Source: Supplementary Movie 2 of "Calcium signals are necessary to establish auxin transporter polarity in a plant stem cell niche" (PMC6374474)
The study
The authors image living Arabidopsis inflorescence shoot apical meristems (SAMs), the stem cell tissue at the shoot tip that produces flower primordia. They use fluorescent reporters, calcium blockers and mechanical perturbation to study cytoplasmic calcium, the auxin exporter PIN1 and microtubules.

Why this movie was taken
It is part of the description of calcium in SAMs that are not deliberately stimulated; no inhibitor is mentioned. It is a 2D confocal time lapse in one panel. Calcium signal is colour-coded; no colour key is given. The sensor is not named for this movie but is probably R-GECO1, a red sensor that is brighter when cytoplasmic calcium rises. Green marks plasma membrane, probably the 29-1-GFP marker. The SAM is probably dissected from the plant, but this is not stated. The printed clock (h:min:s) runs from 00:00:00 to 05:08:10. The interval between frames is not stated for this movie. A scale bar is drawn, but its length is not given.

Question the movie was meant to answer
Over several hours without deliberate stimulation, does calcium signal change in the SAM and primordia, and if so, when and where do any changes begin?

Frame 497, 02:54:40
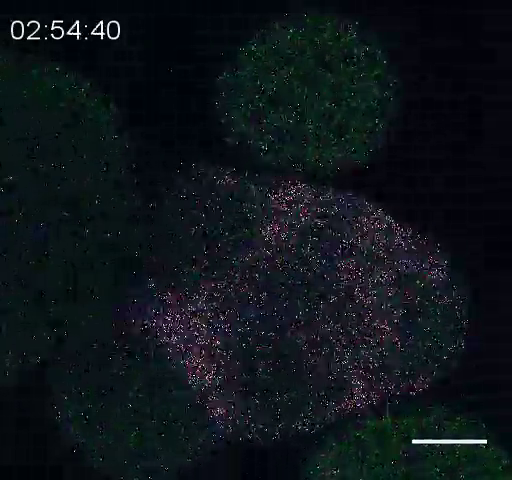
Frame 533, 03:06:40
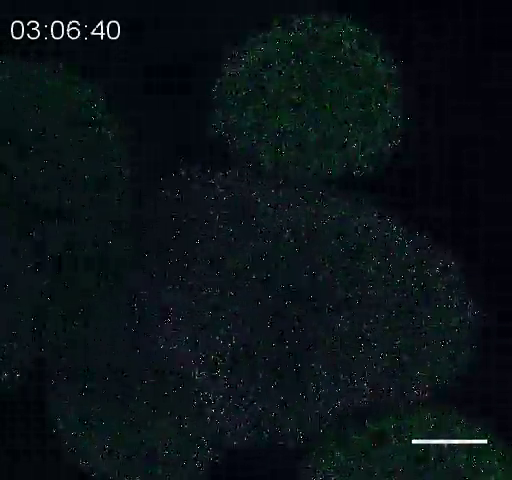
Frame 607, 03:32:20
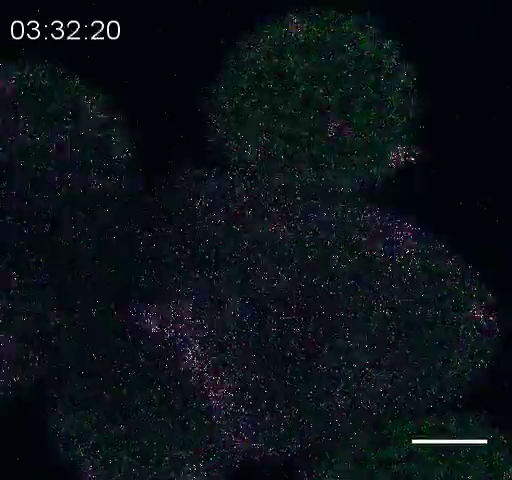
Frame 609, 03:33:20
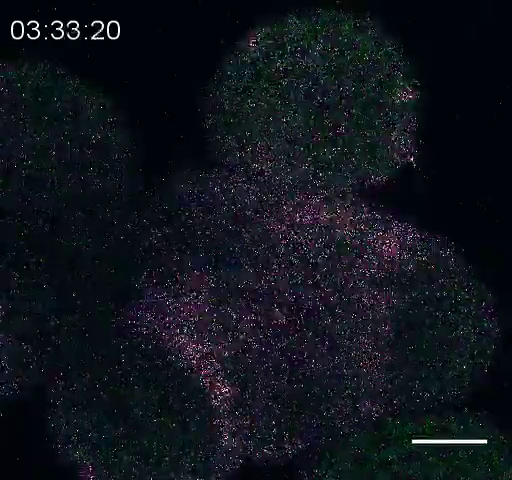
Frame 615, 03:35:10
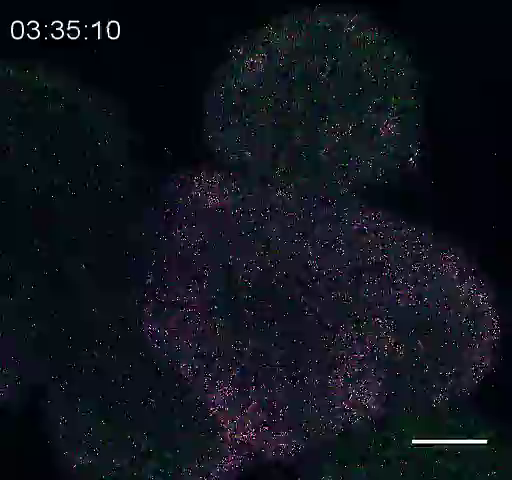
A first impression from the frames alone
Calcium outlines a dim far-end domain before a crease is visible there, and activity passes around it on both sides. Near 175 minutes an inner band of raised calcium borders a dimmer far end in tissue that still looks continuous with the dome in this section. At 213 minutes the far end is a dim region with a sharp edge. By 215 minutes signal runs along its near edge and its outer rim, both toward the lower bud, and its interior stays weaker. At 79 and 105 minutes the dome's far flank took part more evenly. A new organ and its boundary may therefore become functionally separate, with the interior less excitable and the wave splitting around it. The later sections probably cut lower tissue, so a change in sampled cells could make the domain seem to emerge.

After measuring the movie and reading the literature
Calcium waves reach a budding flank late
In a plant shoot tip, four successive calcium waves brightened the tissue beside a bulging flank, probably a young flower bud, about a minute or more before filling the bulge itself, although in only one of the four was that delay clearly longer than delays elsewhere in the dome.

Evidence against a simple reading comes first: in this movie the delay is clearly longer than ordinary dome delays in only 1 of 4 waves. The decisive tests, 3D imaging, a boundary marker and sensor calibration, cannot be run here.

Spontaneous calcium waves sweep the Arabidopsis shoot tip about every 20 minutes. The first reader saw a dim far end bordered by an inner band and outer rim, and proposed a new, less excitable organ with the wave splitting around it.

The picture is real. In 4 of 4 waves (about 176, 215, 237, 258 min) a bright band forms at the inner edge while the tissue beyond stays dark. The interior reaches half its rise 75, 66, 55 and 89 s later, all bootstrap intervals above zero. Equally spaced dome points lag as much in 53, 1.8, 5.2 and 9.2% of draws.

The interior is late, not silent, but its strength is unsettled. It exceeds dome centre in 3 of 4 waves with large masks and falls below it in 3 of 4 with small ROIs; it is usually below the band. The rim leads the interior in only 2 of 4, and rim cells spiked before two waves. Splitting around the interior is therefore not a regular feature.

Emergence over time is not shown. Waves at 79 and 105 min had no unusual edge lag, but the later dim tissue was not yet in the section. The edge was already dim at 150 min, when the wave began on the flank and ran the other way. A bulge shows by about 125 min. No crease crosses the inner edge in this plane; other planes are unknown.

Movie 1 gives the best support: the junction with a continuous lobe lags mid-dome by 113-225 s in 5 of 7 waves, at or beyond 95% of dome lags; 2 of 7 do not, and the lobe itself exceeds that limit in only 2 of 5. Movies 3 and 4 cannot test it.

I infer, at about 50%, slowed passage at a meristem-primordium boundary. Section geometry is the main rival (30%). Symplastic domains and low PDLP2 at this boundary make slow coupling plausible but do not test it.

The source paper discusses initiation sites and speed; its Fig. 3 and Supplementary Figs 5, 7 and 10 show no boundary delay. A reviewer remarked that waves cross the SAM and then primordia. What is left as new is the measured lag, in two specimens.

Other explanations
1. Section geometry (about 30%). FOR: the outline expands throughout, bringing new tissue in; on a sloping flank an in-plane gap may hide a longer 3D path, and rim and interior are different layers or depths; the dome also shows a bright rim and dark core. AGAINST: the edge lies inside tissue that looks continuous and is sharp at 215 min. Cannot be excluded without 3D data.
2. Less excitable interior, with the wave splitting around it (about 10%). FOR: interior below the band in 3 of 4 or 4 of 4 waves, and below dome centre in 3 of 4 by small ROIs; rim first in 2 of 4; ring around a dark core at frame 671. AGAINST: interior above dome centre in 3 of 4 by large masks; rim and interior simultaneous in 2 of 4.
3. Independent rim or flank initiation (about 7% as main cause, likely contributor). FOR: spikes at frames 601-607 and 667; flank-first wave at 150 min. AGAINST: does not explain the late interior.
4. Low sensor expression or display artefact (about 3%). FOR: lower red/green; visible compression blocks. AGAINST: neither would delay half-rise in ordered fashion. Expression was not calibrated, so a contribution to lower amplitude is untested.

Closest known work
Nearest opened: PMC6374474, the source. Same: the same waves; a reviewer's SAM-then-primordia order. Left as new: a measured 55-89 s lag at an inner edge in 4 of 4 waves, and a Movie 1 junction lag in 5 of 7.
PMC5371771 (opened): review. Same idea: symplastic domains in the SAM, with PDLP2 weaker in the zone between floral primordia and meristem. Differs: dye and protein evidence; no calcium-wave timing in the passages returned.
PMC4666715 (not opened; abstract): STM correlates with curvature in the boundary; no calcium in the abstract.
PMC7210756 (not opened; abstract): symplasmic isolation in somatic embryogenesis; different tissue.
Six searches returned no other paper on calcium waves at SAM primordium boundaries; this is not an exhaustive search.

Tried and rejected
Rejected: a silent interior (it rises in 4 of 4); consistent routing around both sides (rim first in only 2 of 4); the comparison of the same tissue at 79 and 105 min (it was outside the section).
Withdrawn from my first version: that the interior fires as strongly as the dome centre in general (masks and small ROIs disagree), that it is always weaker than the band, and the wrong search count.
Limits: the 215-min rim ROI in a check sat on a pre-existing bright spot and was replaced by a whole-rim mask; rim masks at 237 and 258 min are cut by the image border; at 176 min the small far-end ROI in a check was dominated by a one-frame spike. The 284-min wave was viewed and mapped but not timed because the far end leaves the field. Clock times were read for the four main waves; the early control used the mean interval. Tests that could not be run: 3D imaging, boundary or PIN1 marker, ionomycin calibration.

